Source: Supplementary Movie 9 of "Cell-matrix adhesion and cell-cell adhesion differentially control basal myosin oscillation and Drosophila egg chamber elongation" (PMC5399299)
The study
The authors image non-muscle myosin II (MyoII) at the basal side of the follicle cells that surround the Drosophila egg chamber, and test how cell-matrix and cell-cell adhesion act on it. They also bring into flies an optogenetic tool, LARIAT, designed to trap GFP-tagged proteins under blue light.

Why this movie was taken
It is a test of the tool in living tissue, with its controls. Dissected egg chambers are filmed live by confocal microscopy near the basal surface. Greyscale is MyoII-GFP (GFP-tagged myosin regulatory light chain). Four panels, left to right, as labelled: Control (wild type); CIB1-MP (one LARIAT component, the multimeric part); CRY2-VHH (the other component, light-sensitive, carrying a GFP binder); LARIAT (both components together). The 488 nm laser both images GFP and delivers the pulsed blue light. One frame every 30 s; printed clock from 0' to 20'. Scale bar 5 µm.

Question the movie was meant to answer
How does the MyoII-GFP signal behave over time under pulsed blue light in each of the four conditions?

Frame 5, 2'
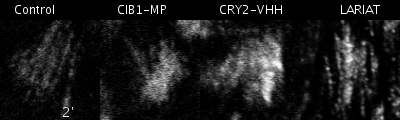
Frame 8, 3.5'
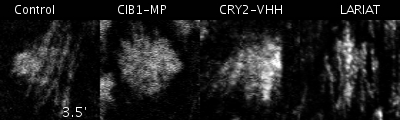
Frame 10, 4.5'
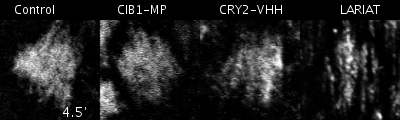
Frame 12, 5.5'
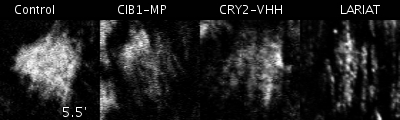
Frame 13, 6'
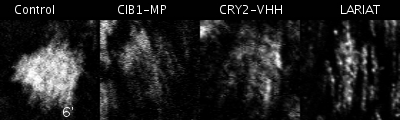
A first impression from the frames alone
Each round starts on the same flank and ends in the same corner, suggesting a fixed intracellular direction. Seen: MyoII first thickens on the lower/right side near the converging strands at 1-2', 8.5-9' and 15-16'. Release leaves the upper-left corner or strand for last near 5.5', 12.5-13.5' and 19.5-20'. Inference: the cell may have a persistent initiation site and a persistent sink, so the oscillator would be spatially polarised and not uniformly excitable. Adhesion density, a Rho activator patch or local actin architecture could fix the start.

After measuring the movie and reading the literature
One cell's myosin pulses sweep one way
In one fly egg-chamber cell of six measured, three successive pulses of the motor protein myosin spread from the lower-right side and faded last at the upper left; the other five cells did not keep one direction throughout, so chance is not ruled out.

Follicle cells pulse: myosin II loads on the fibres at their base and leaves again about every seven minutes. The first reader saw that in the CIB1-MP cell each pulse seemed to start on the lower-right flank and end in the upper-left corner.

For this one cell the pixels agree. Half-maximum rise times gave sweeps toward 147, 149 and 126 degrees in three of three rounds, with maps correlated at about 0.75. Release was also last up-left, at 150, 155 and 167 degrees, less tightly, and the third release is cut off. Another mask, three blurs and three thresholds gave the same broad direction. It does not look like a focus sweep: gaps stayed dark and the upper-left box stayed low and steady while the lower right rose several-fold.

Several measurements go against a fixed site. The starting point moves from the margin in round one to a more interior place later, and at the lowest threshold the third round matches poorly. Because the maps are smooth, only a general direction repeats.

Nor is it general: one of six cells mapped keeps its direction. The control cell gave -89, 7 and 47 degrees; CRY2-VHH, integrin and E-cadherin onset maps barely correlate or anticorrelate; the talin cell agrees for one pair of rounds. In the wild-type ROCK movie the ROCK patch appears centre-right in one round and left in the next. CRY2-VHH release and a cut-off neighbour show similar directions each round, but weakly. Three directions within 25 degrees has a chance of about 1.5% in one cell, roughly 8% over six. I did not degrade the bright cell to match the noisier movies, so repetition there could be missed.

The source paper plots this cell as whole-cell intensity and cluster area, with five stills; the text I read does not discuss where pulses start. The 2018 follow-up reports that ROCK begins at the basal junction and flows inward with myosin behind it. A sweep from a flank is therefore expected. What is left is one cell favouring one direction three times. I found no paper mapping this between rounds, but searched only openly licensed text.

The best account is the known flow biased by that cell's stable layout, about 50%, with chance at about 35%; neighbour timing is possible but its lags slip. The mechanism is untested. Movies with ten or more rounds per cell, a Rho1 or talin marker and z-stacks would decide.

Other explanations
1. Chance agreement of three rounds, with the start free to move (about 35%). For: 1 of 6 cells, p about 0.08 after correction; 5 of 6 wander; the start site itself moves. Against: offsets agree too and the latest sites lie within about 5 px, though onset and offset are not independent.
2. Timing imposed by neighbours, a wave from upper-right cell to centre to lower-left (about 10%). For: upper-right corner peaks at 3', 8', 14', lower-left at 5', 11.5', 19', centre at 4', 11', 18.5'. Against: the upper-right lead slips from about 1 to 4 min and it peaks again at 18'; the upper-left corner has one large peak only; the lower-left cell's own onset runs rightward, not up-left. Corners are fragments of cells, so this stays weak.
3. Focal tilt, drift or tissue motion (about 4%). Against: steady gaps, steady upper-left box during onset, small shifts, neighbours out of step. No z-stack to close it fully.
4. Effect of CIB1-MP itself (about 1%). The paper reports no effect on clustering; one cell, untestable here.

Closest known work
PMC5865161 (opened; 2018 follow-up): ROCK oscillation starts at the basal junction where Rho1 sits and flows inward, myosin flow follows about 1 min later, with a membrane-to-centre model. Same: a directed intracellular sweep in the same cell type and oscillator. Differs: the passages read do not ask whether successive rounds in one cell use the same side, nor map release. Left as new: one cell whose broad direction repeated in three rounds.
PMC4759631 (opened by keyword): phosphatase Flw regulates basal oscillations; no within-cell direction found.
PMC11001887 (opened by keyword): tissue-scale posterior-to-anterior expansion wave and fibre-scale flow; no round-to-round start sites found.
PMC10659369 (opened by keyword): RhoGEF/RhoGAP waves in nurse cells; says Zipper-GFP in follicle cells showed no such waves.
Seen only in search lists, not opened: PMC7263567, PMC4445457, PMC7043108, PMC9000090.

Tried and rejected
Focus sweep, drift and saturation as causes. A fixed pinpoint start: earliest site moves from margin to interior. A rule shared by all cells: 5 of 6 fail; control early sites move from (30,45) to (42,54) to (52,59) at threshold 90. CRY2-VHH offsets lie within 16 deg (p=0.006) but R2 is 0.16-0.39 and rho 0.18-0.25, and its onsets do not agree: noted, not counted. Rotation null was of limited use because smooth maps stay correlated. The Paxillin montage was too small to read. LARIAT panel not mapped because it does not cycle. Not run: noise-matched degradation of the CIB1-MP cell, needed before the negatives in the dimmer-contrast movies count fully.

